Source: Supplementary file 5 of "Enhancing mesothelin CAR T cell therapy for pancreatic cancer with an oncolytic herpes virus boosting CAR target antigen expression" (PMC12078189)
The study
The authors built an oncolytic herpes simplex virus type 1 carrying the human mesothelin (MSLN) gene in place of both viral γ34.5 genes (HSV-MSLN), and test it with T cells carrying a chimeric antigen receptor (CAR) against human MSLN, in mouse pancreatic cancer cells and tumours.

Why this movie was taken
It is one of a set of time-lapse films comparing cultures with and without virus and with different T cells. From the order in the text, this is the virus plus mock-T condition (the file has no caption of its own). Mouse pancreatic cancer KPC cells expressing RFP (red) were infected with HSV-MSLN at a multiplicity of infection of 0.5; 24 h later mock-T cells (mouse T cells not transduced with the CAR, no fluorescent label stated) were added at 1:1. Red marks the cancer cells; grey is transmitted light. Single field, 20X objective, one image per hour for 36 h; the printed clock runs 00:00 to 00:36, apparently hours. Scale bar 100 µm.

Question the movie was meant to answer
What happens to the red cancer cells, and to the area they cover, over 36 h with virus and T cells lacking the CAR?

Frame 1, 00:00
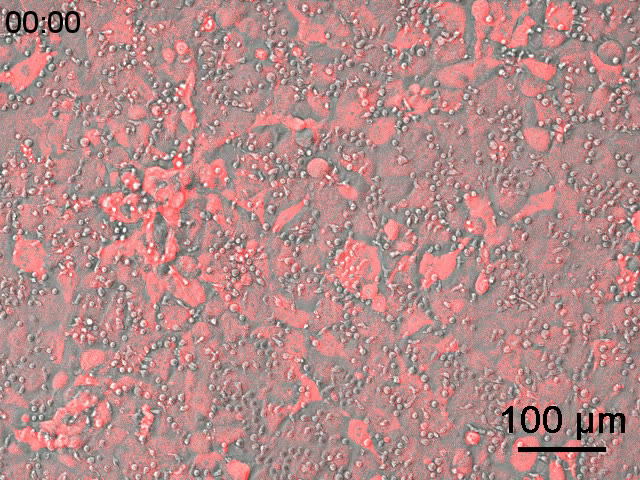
The culture pairs a sheet of KPC pancreatic cancer cells with T cells that lack the receptor for the virus-delivered antigen. HSV-1 normally enters a cell, replicates in its nucleus, and kills it as progeny spread to neighbours. Losing both γ34.5 genes weakens the virus's ability to counter the PKR shutdown of protein synthesis, so replication depends on how well the host cell defends itself. Infected cells should also make human MSLN, but mock-T cells have no CAR to recognise it. The film therefore tests viral killing plus any CAR-independent T cell effect.

Twenty-four hours into infection, the cancer cells still form a nearly continuous layer. RFP ranges from faint in broad, flat cells to strong in spindle-shaped, compact or clustered ones, probably reflecting differences in expression and cell thickness. A few cells are rounded, and some strongly labelled clusters look irregular with gaps inside, which could be early viral damage, but neither infection nor MSLN is labelled here. At a multiplicity of 0.5, about 40% of cells would be expected to receive virus at first if entry is efficient. The small, unlabelled cells about 8 µm across, presumably T cells, lie scattered over the layer; many are round and some elongated, as motile T cells often are.

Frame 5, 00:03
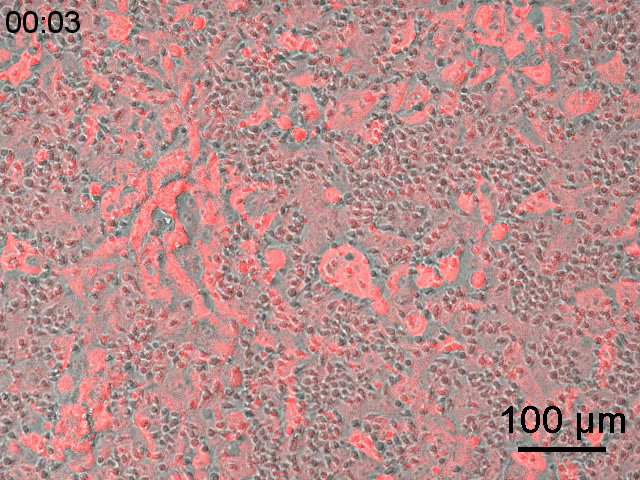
The T cells have settled onto the tumour layer while the cancer cells stay alive enough to keep reshaping. By the first hour many more small cells lie on the layer, too fast for division, so they have probably sunk from the medium; their switch to dark bodies is largely a focus change, which may also exaggerate the increase. They then gather in dense patches, mostly over the flat, weakly labelled cells. The red tint on many probably comes from the cancer cells above or beneath them.

The strongly labelled cancer cells change shape rather than disappear. The left-hand cluster pulls into elongated strands around a gap, and a spread cell near the centre compacts into rounded lobes. Its larger neighbour becomes smooth-edged, with several round spots that could be nuclei, vacuoles or overlying T cells. Virus-driven cytoskeletal collapse could cause this rounding, but so could migration or mitosis. RFP-covered area shows no clear loss, so there is no evidence yet of widespread killing.

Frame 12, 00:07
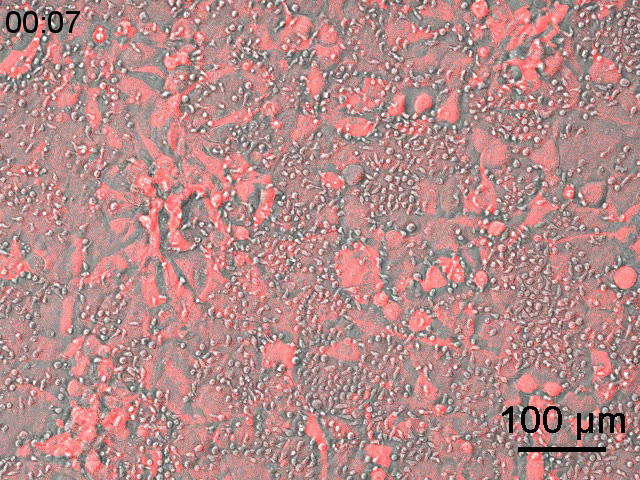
The strongly labelled cancer cells are now pulling apart locally, but the layer as a whole is surviving. In the left-hand cluster, the cells first lengthen into strands radiating around the gap. By 00:06 the gap has widened, and by 00:07 the strands around it have shortened and thickened into lumpy, rounded masses. This fits cells losing adhesion and contracting, as HSV-1 does when it disrupts the cytoskeleton, although tension within a crowded cluster could also do it. The large central cell keeps its RFP but loses its smooth outline. Above it, a smooth, rounded cell about 25 µm across with little RFP stands out from 00:06. The same spot was equally pale at 00:04 and 00:05, so this is probably a weakly expressing cell that has rounded up, rather than one that has just leaked its RFP.

Many T cells are elongated, consistent with crawling, and some touch cancer cells without obvious local killing. Their apparent thinning coincides with a refocus at 00:06, so it does not establish T cell loss. RFP-covered area still shows no clear overall decline.

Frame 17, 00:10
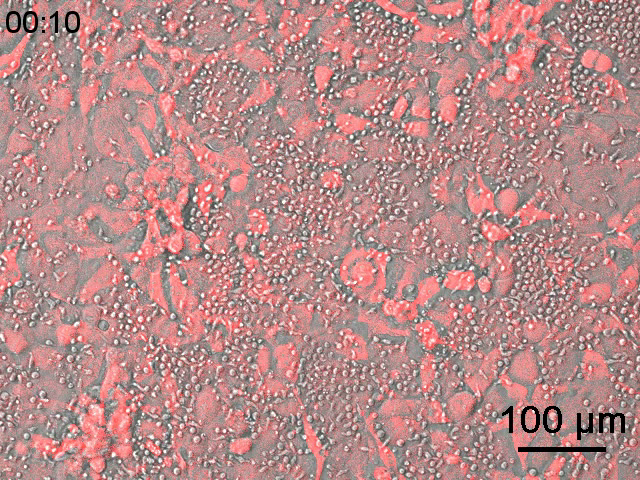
The KPC layer is still holding, with local contraction offset by cells that stay spread and, in one place, probably divide. In the left-hand cluster, the strands draw into a lumpy ring around an oval gap by 00:09, then into a tighter knot by 00:10. Flat neighbours still cover the surroundings, so this looks like contraction and rearrangement rather than a spreading plaque.

Near the upper right edge, a rounded cell at 00:09 is replaced by two joined, equal halves at 00:10, probably daughters of a division. HSV-1 usually blocks the cell cycle, so that cell was probably uninfected or only weakly infected, and some rounding here is clearly not proof of viral damage.

The large central cell develops nested circular outlines, suggesting a big vacuole or one cell engulfed by another. The pale rounded cell is gone by 00:08, and an equally pale, flat area takes its place, so it may have re-spread; lysis or detachment cannot be excluded. T cells remain abundant, now packed in patches over weakly labelled cells without obvious killing beneath them.

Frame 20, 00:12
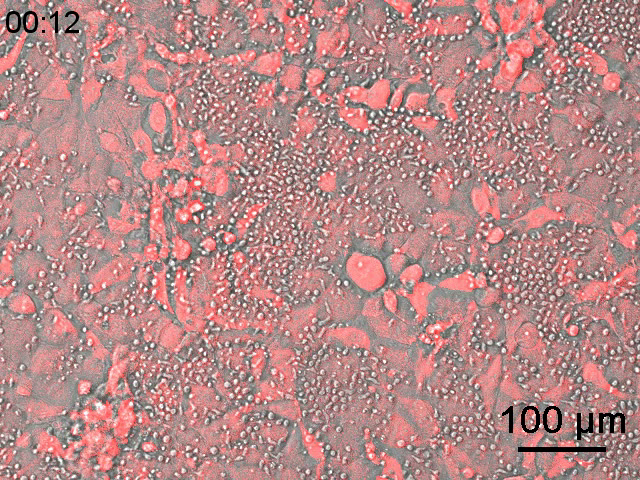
The strongly labelled cancer cells keep losing their spread shape, but they hold their contents, so the damage is still mostly rounding rather than lysis. The large central cell loses its nested outlines between 00:11 and 00:12 and draws into a smooth oval about 45 µm long, with a cleared margin around it. Its strong RFP suggests an intact membrane. Such rapid detachment fits virus-driven loss of adhesion, but a large polyploid cell entering mitosis could look similar. The vanished outlines weaken the earlier idea of a stable vacuole or engulfed cell.

In the left-hand cluster, the knot loosens into strands and separate rounded bodies, probably cells or fragments losing contact with one another. The paired cells near the upper right edge have moved apart, one elongated and one still round, which supports division.

T cells pack more densely beside this cluster, yet the weakly labelled layer beneath persists, and total RFP-covered area shows no clear decline.

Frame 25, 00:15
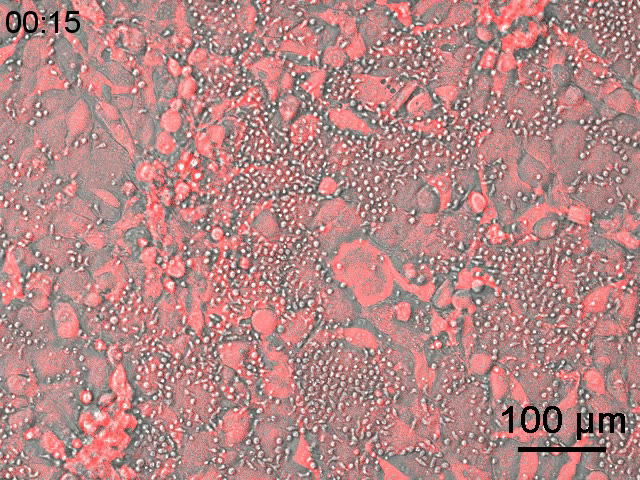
The large central cancer cell was probably in mitosis, not dying. It stays a smooth oval through 00:13, a deep cleft cuts into it at 00:14, and by 00:15 it has re-spread into one broad, flat cell about 70 µm across. This sequence fits a large, probably polyploid cell that rounded up, began cleavage and failed to complete it, though two daughters lying tightly together could look similar. The earlier suggestion of virus-driven detachment is therefore weakened: the cell regained adhesion and kept its RFP, and a productively infected cell would rarely do that.

The left-hand cluster behaves differently. Its strands break into a chain of rounded bodies and small bright fragments that do not re-spread, so viral damage or apoptosis remains plausible there.

Elsewhere, a compact group near the top flattens, and one of its cells now contains dark, vacuole-like spots. T cells still crowd the weakly labelled layer without clearing it. The cancer cells are now gaining ground overall: the part of the field with strong RFP, roughly level near 24% until 00:12, reaches about 30% by 00:15. Growth and re-spreading, or more RFP per cell, therefore exceed local loss.

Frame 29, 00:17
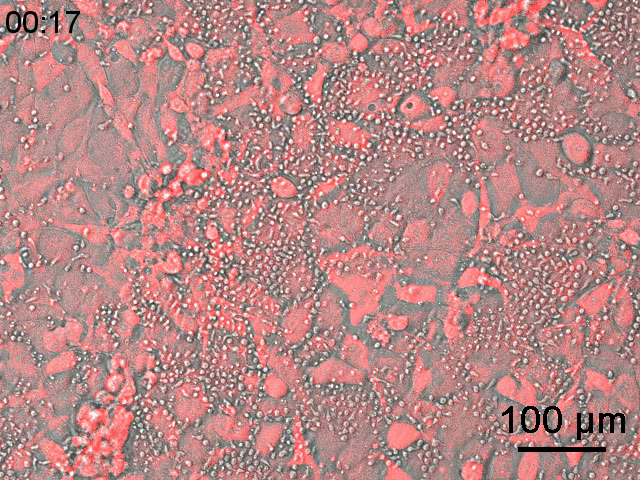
The KPC layer is still turning over cell by cell, with spreading and rounding side by side and only local signs of death. The large central cell is clearly viable: its smooth margin turns angular at 00:16, and by 00:17 it is an irregular sheet with a ragged, ruffle-like upper edge, as expected of a cell re-attaching and crawling. Toward the right, a weakly labelled cell rounds up to about 35 µm, probably entering mitosis, though viral rounding could look the same this early.

Just right of the central cell, a group of rounded cells breaks up by 00:17, leaving granular, RFP-positive material that suggests cell death. In the left-hand cluster, the upper chain of rounded bodies gives way to elongated, spread cells, while lower bodies draw into a compact strand. Some may therefore have re-spread or moved away, so the earlier statement that they do not re-spread was too firm.

T cells remain patchy, with flat cancer cells intact among them, and RFP-covered area shows no clear fall.

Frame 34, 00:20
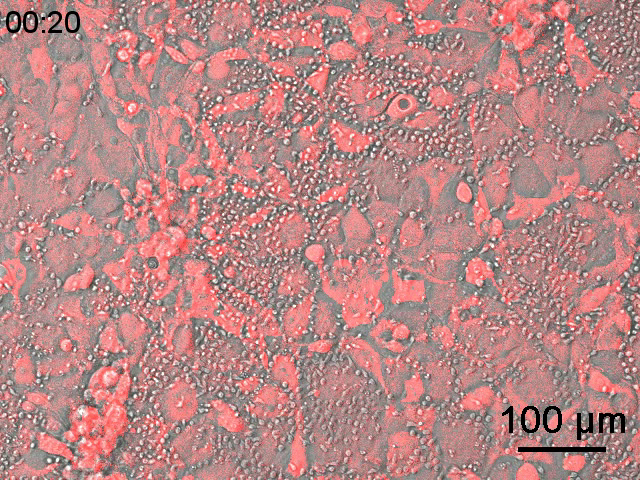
The cancer cells are still repairing and refilling the layer faster than they are lost. The part of the field with strong RFP climbs to about 33% by 00:20, from about 31% at 00:17. Beside the left-hand cluster, granular, rounded material gives way by 00:19 to a broad, strongly labelled sheet edged by T cells, so at least some cells there have re-spread or spread in. The large central cell also stays flat and RFP-positive. The rounded cell toward the right is gone by 00:18, with flat cells around its position. Completed mitosis fits, but daughters cannot be followed and detachment is possible.

The debris right of the central cell disperses, so death there remains local. A contracted cell just above it looks lobed by 00:19 but keeps strong RFP and a long tail. Many of the bumps are about T cell size, so T cells sitting on it explain the shape as well as blebbing does. Near the top, one cell's dark inclusion enlarges to a ring about 20 µm across, probably a swelling vacuole or an engulfed cell.

Below the centre, T cells pack within a sharp polygonal outline matching a flat cancer cell. They may have crawled beneath it, yet it persists.

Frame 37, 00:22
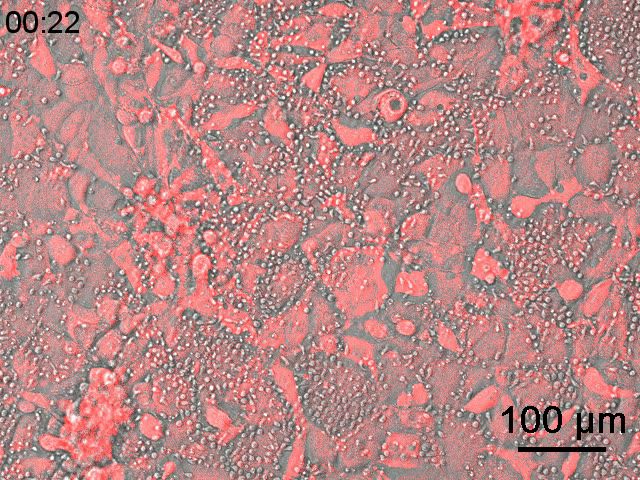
The KPC layer is still holding through reversible shape change rather than net loss. In the left-hand cluster, the cells bead into several distinct, RFP-rich rounded bodies at 00:21, then by 00:22 some draw out again into stubby arms radiating from a compact core. Repeated rounding and extension implies working cytoskeletons in at least some of these cells, so rounding here is a poor sign of irreversible viral damage. The large central cell flattens into a smoother, fuller sheet, consistent with continued adhesion.

Toward the right, a spread cell pulls most of its body into a rounded mass tethered to a branched extension, probably tail retraction during migration, though viral rounding could begin this way.

Near the top, the cell with the dark inclusion shortens around it into nested rings. That suits engulfment of another cell, but a vacuole remains possible.

T cells stay packed within the polygonal patch below the centre, and a similar patch sharpens at the right, without clearing the cancer cells there. RFP-covered area shows no clear decline.

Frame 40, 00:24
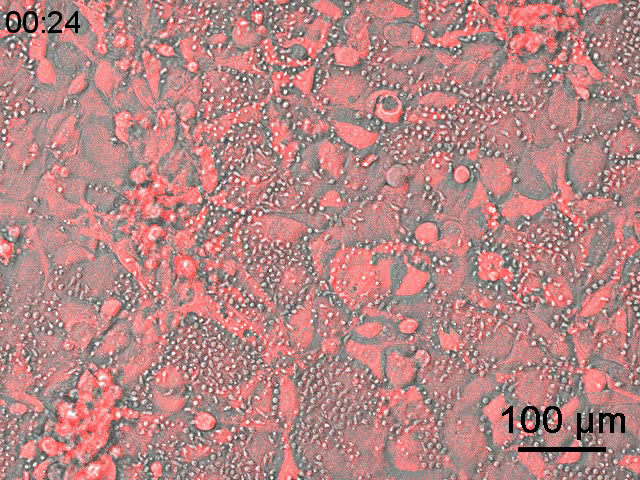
The KPC layer is still producing new cells, but its gain has levelled off. Beside the lower-left clump, a flat cancer cell rounds up by 00:23 to about 45 µm, pushing T cells into a rim around it, and by 00:24 a furrow crosses it, leaving two stacked halves that begin to flatten. This is probably a division, and its speed argues against viral rounding.

The tethered cell toward the right has re-spread into a broad body, so its retraction was reversible and consistent with migration. The squarish neighbour of the large central cell likewise spreads into the gap beside it.

Above the central cell, a weakly labelled cell rounds into a smooth sphere at 00:23 and 00:24. Its RFP is slightly higher than when that spot was flat, so it has not leaked its contents; mitosis or viral rounding could each produce this. In the left-hand cluster, cells remain lumpy with small fragments, so some damage there is likely.

T cells pack more tightly into a patch just below that cluster, yet labelled cells persist around it. The part of the field with strong RFP stays near 34% from 00:22 to 00:24, so its earlier rise has stopped.

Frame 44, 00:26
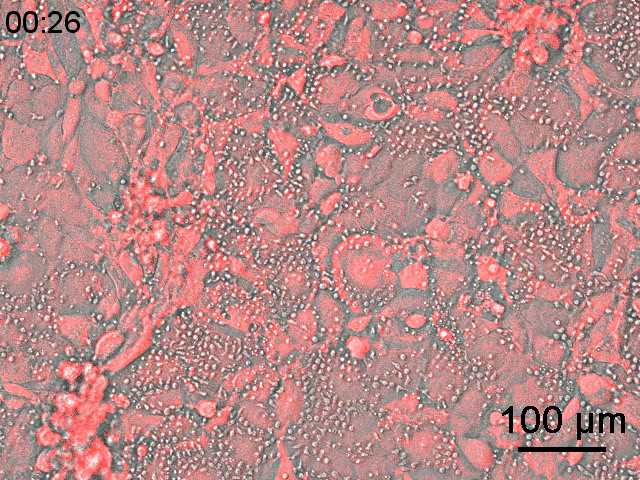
The KPC layer turns from gain to slow loss of RFP. The part of the field with strong RFP drops from about 34% at 00:24 to 31% at 00:26, and the drop remains when areas of equal transmitted brightness are compared. Since large holes do not open, weaker RFP per cell and flattening could contribute as well as death. In other work, HSV-1's vhs protein degrades cellular mRNA (PMC10317221), so infected cells might dim while still attached.

Between the two left-hand clumps, irregular cells narrow through 00:25, and by 00:26 they form parallel RFP-positive strands, which suggests migration or tension. Some material in the upper clump stays beaded and fragmented, so local damage remains plausible.

The two stacked halves beside the lower clump give way to flat cells by 00:25, which fits daughters re-spreading. Near the top, the cell with the ring-shaped inclusion also spreads out again.

The weakly labelled sphere gives way to a blurred patch at 00:25 and flat cells at 00:26, so re-spreading is as likely as lysis. A round cell to its right becomes sharply lobed at 00:25 and 00:26, suggesting apoptotic or transient blebbing. T cells begin to loosen from the polygonal patch below the centre, leaving flat cancer cells there, but stay packed just below the left-hand cluster.

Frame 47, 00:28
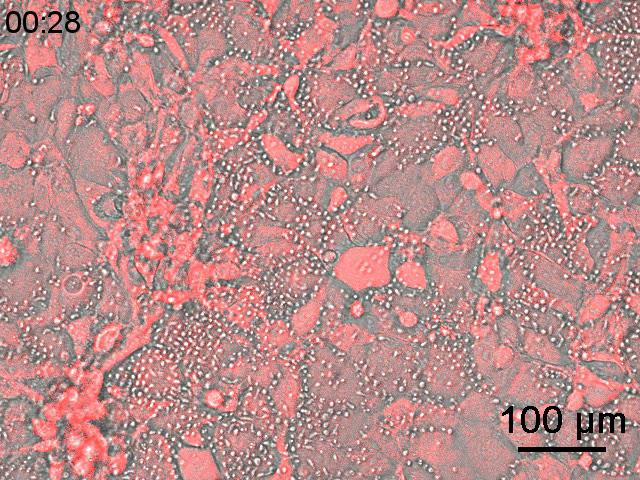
The KPC cells are still cycling between spread and contracted shapes while the layer slowly loses RFP: the strongly labelled part of the field slips from about 31% to 29%. The large central cell keeps its broad outline with a strongly labelled crescent through 00:27. By 00:28 it has drawn in to an angular body about 65 µm across and its RFP looks stronger, probably because the same protein now sits in a thicker cell. The crescent disappears with this contraction; it was probably a folded lamella or a closely wrapped neighbour. Just below left, a rounded cell gives way to an elongated one, consistent with re-spreading, beside a small lobed remnant that may be dying.

Farther right, the cell that was sharply lobed at 00:26 is smooth and partly spread by 00:27, so its blebbing was not immediately fatal.

In the left-hand cluster, the aligned strands break up into a wider, lumpy mass, so that alignment was partly transient. Near the top, the inclusion-bearing cell elongates and its inclusion stretches with it, while a flat cell below left of the cluster shows a new nested ring, perhaps another engulfed cell or vacuole. T cells regroup over weakly labelled cells without clearing them.

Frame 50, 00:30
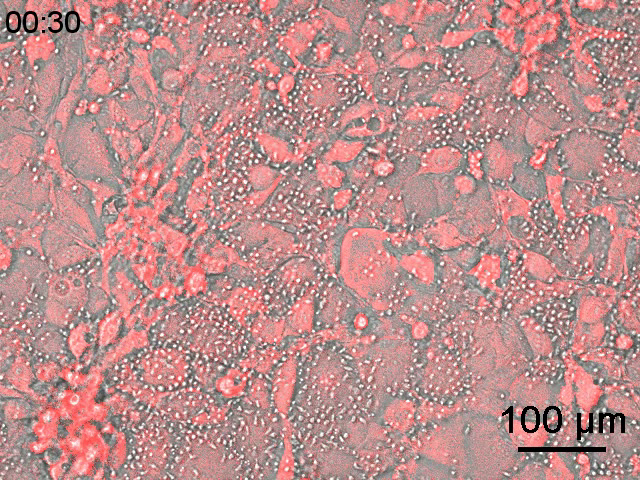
The KPC cells are still recovering their spread shape, while a few newly lobed cells keep death local. The large central cell reverses its contraction by 00:29 and by 00:30 is a thin sheet about 80 µm across. Its RFP dims as it flattens, supporting the thickness explanation. A strongly labelled crescent reappears along its upper-left margin, so this is more likely a recurring thick fold of the same cell than a wrapped neighbour.

In the left-hand cluster, cells partly fill the gaps, while two rounded, RFP-rich bodies sit at its lower edge. Toward the right, part of a branched cell becomes a lobed body by 00:29, and a second lobed body appears nearby by 00:30; both suggest apoptotic blebbing, without showing whether virus is the cause.

Near the top, the stretched inclusion resolves into two separate round cavities by 00:30. The cell with the nested ring left of the cluster now holds several smaller rings. Both changes favour vacuoles that split or multiply over one engulfed cell. T cells redistribute from the dense patch below the cluster, leaving intact cancer cells. The part of the field with strong RFP holds near 29%, still above its starting level.

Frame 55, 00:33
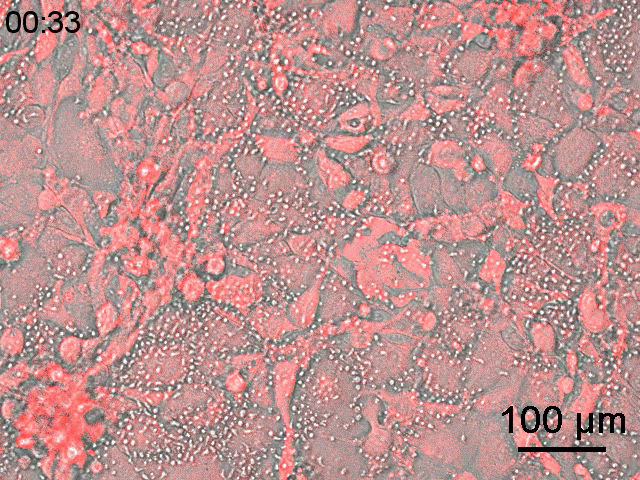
The KPC cells are again stretching between the two strongly labelled left-hand clumps, and single rounded cells are separating from the upper one. From 00:31 the bridging cells narrow, forming long parallel strands by 00:33, so the earlier alignment has recurred; tension or migration between the clumps probably drives it. At the upper clump's lower edge, two RFP-rich bodies become smooth spheres, and a nearby indented cell closes from a crescent into another. Viral rounding, mitosis and early death all fit, but their RFP suggests intact membranes.

The large central cell reshapes from a smooth sheet into a ragged, lobed one by 00:33, overlapping its squarish neighbour until their border is hard to follow. Fusion is possible, but crawling contact is simpler. The cell with several small rings persists as they become less distinct, favouring reversible vacuoles. Farther right, the rounded cell that blebbed at 00:26 and then recovered now fades and loses its edge, so it is probably dying after all.

T cells now trace the margins of flat cancer cells below the upper clump without clearing them. The part of the field with strong RFP slips again, from about 29% to 27%, although the flat layer stays nearly continuous.

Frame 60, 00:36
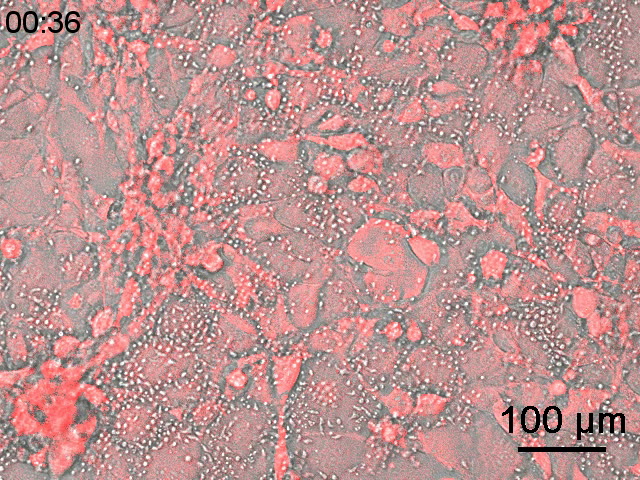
The KPC layer reaches the end of the film still RFP-positive and nearly continuous, so virus plus CAR-less T cells has not cleared it in 36 h. It has nonetheless stopped expanding: the strongly labelled part of the field, about 34% at 00:24, is down to about 26%, close to where it began. The large central cell rounds out from a ragged sheet into a smooth-edged disc about 90 µm across. By 00:35 a separate, strongly labelled oval cell borders it, which weakens the earlier suggestion of fusion.

Damage stays focal. The upper left-hand clump becomes more granular and beaded, with one rounded body still at its lower edge, probably a mix of dying and contracted cells. To the right of the central cell, a spindle-shaped cell contracts into a scalloped body. It is the cell that looked lobed at 00:19 and has kept its RFP since, so reversible retraction fits better than death. The lower clump ends as a dense mass.

T cells remain abundant in patches over intact, weakly labelled cells. Division and re-spreading probably offset part of the loss. Slowed growth, death and dimming of infected cells could all lie behind the fall in RFP, and the film does not reveal how many cells are infected.

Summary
HSV-MSLN should replicate in KPC cells, lyse them and spread, more weakly without γ34.5. Infected cells should display human MSLN, which mock-T cells cannot recognise through a CAR. Neither infection nor MSLN is labelled here.

The KPC layer, already 24 h past infection at 00:00, stayed nearly continuous to 00:36, but its RFP rose and then fell. The strongly labelled part of the field held near 24% to 00:12, climbed to about 34% by 00:22 to 00:24, and slipped back to about 26%. T cells settled within the first hour, then crawled and packed in patches over, or perhaps beneath, weakly labelled cells. These patches loosened and re-formed without clearing the cells there.

The upper left-hand clump contracted, beaded, re-spread and stretched toward the lower clump (00:26, 00:33), ending granular; the lower clump grew into a dense mass. The large central cell rounded by 00:12, was cleft at 00:14, re-spread by 00:15, and was a disc about 90 µm across by 00:36. Probable divisions (00:10, 00:24) accompanied scattered probable deaths: granular debris (00:17), and lobed or fading cells (00:26 to 00:33). Rounding and lobing often reversed, so neither alone marks a dying cell.

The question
With virus and T cells lacking the CAR, the cancer cells persist. The area they cover with strong RFP grows by nearly half, stops growing around 00:22 to 00:24, and returns almost to its starting level by 00:36. Cell death is visible but focal, and no spreading plaque forms.

The paper's companion films, measured the same way, give this meaning. Strong RFP keeps rising without virus (35% to 52% untreated; 25% to 53% with CAR-T cells alone). With virus alone it peaks at about the same time as here and then declines (20% to 36% to 30%), so mock-T cells add little that is visible. With virus plus CAR-T cells it falls to about 9% and the layer opens into bare areas with clumps. The virus therefore probably restrains growth or dims RFP, and clearance needs the CAR together with the virus.

The answer is partial. Each condition is one field with a different starting density, and the virus-only film has different optics. RFP above a threshold mixes cell number, thickness and RFP per cell. HSV-1's vhs protein degrades cellular mRNA (PMC10317221), so infected cells could dim without dying. Bleaching is an unlikely cause, since the no-virus films keep rising, if exposure was the same.

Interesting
1. The large central cell rounded, began to cleave and re-spread as apparently one cell (00:12–00:15). Failed cytokinesis in a polyploid cell is probable; two tightly apposed daughters remain possible. I am moderately sure. A nuclear reporter and membrane marker would distinguish them, and an HSV reporter would show whether infection matters.

2. A cell near the top held an inclusion that swelled into a ring (00:20), stretched (00:28) and became two round cavities (00:30). Another cell's single ring became several smaller ones (00:28–00:30), and neighbours near the top also carried dark spots. This favours vacuolation over engulfment. I am sure of the structures, not their nature. Separately labelled T and cancer cells, with LAMP1 and dextran uptake, would test this.

3. T cells packed within the outlines of certain flat cells, sharply below the centre at 00:20 to 00:24, then dispersed. They may crawl beneath these cells or be confined by taller neighbours. I am confident of the packing, unsure of its cause. Confocal z-stacks, ICAM-1 staining and LFA-1 blockade, with uninfected controls, could separate these explanations.

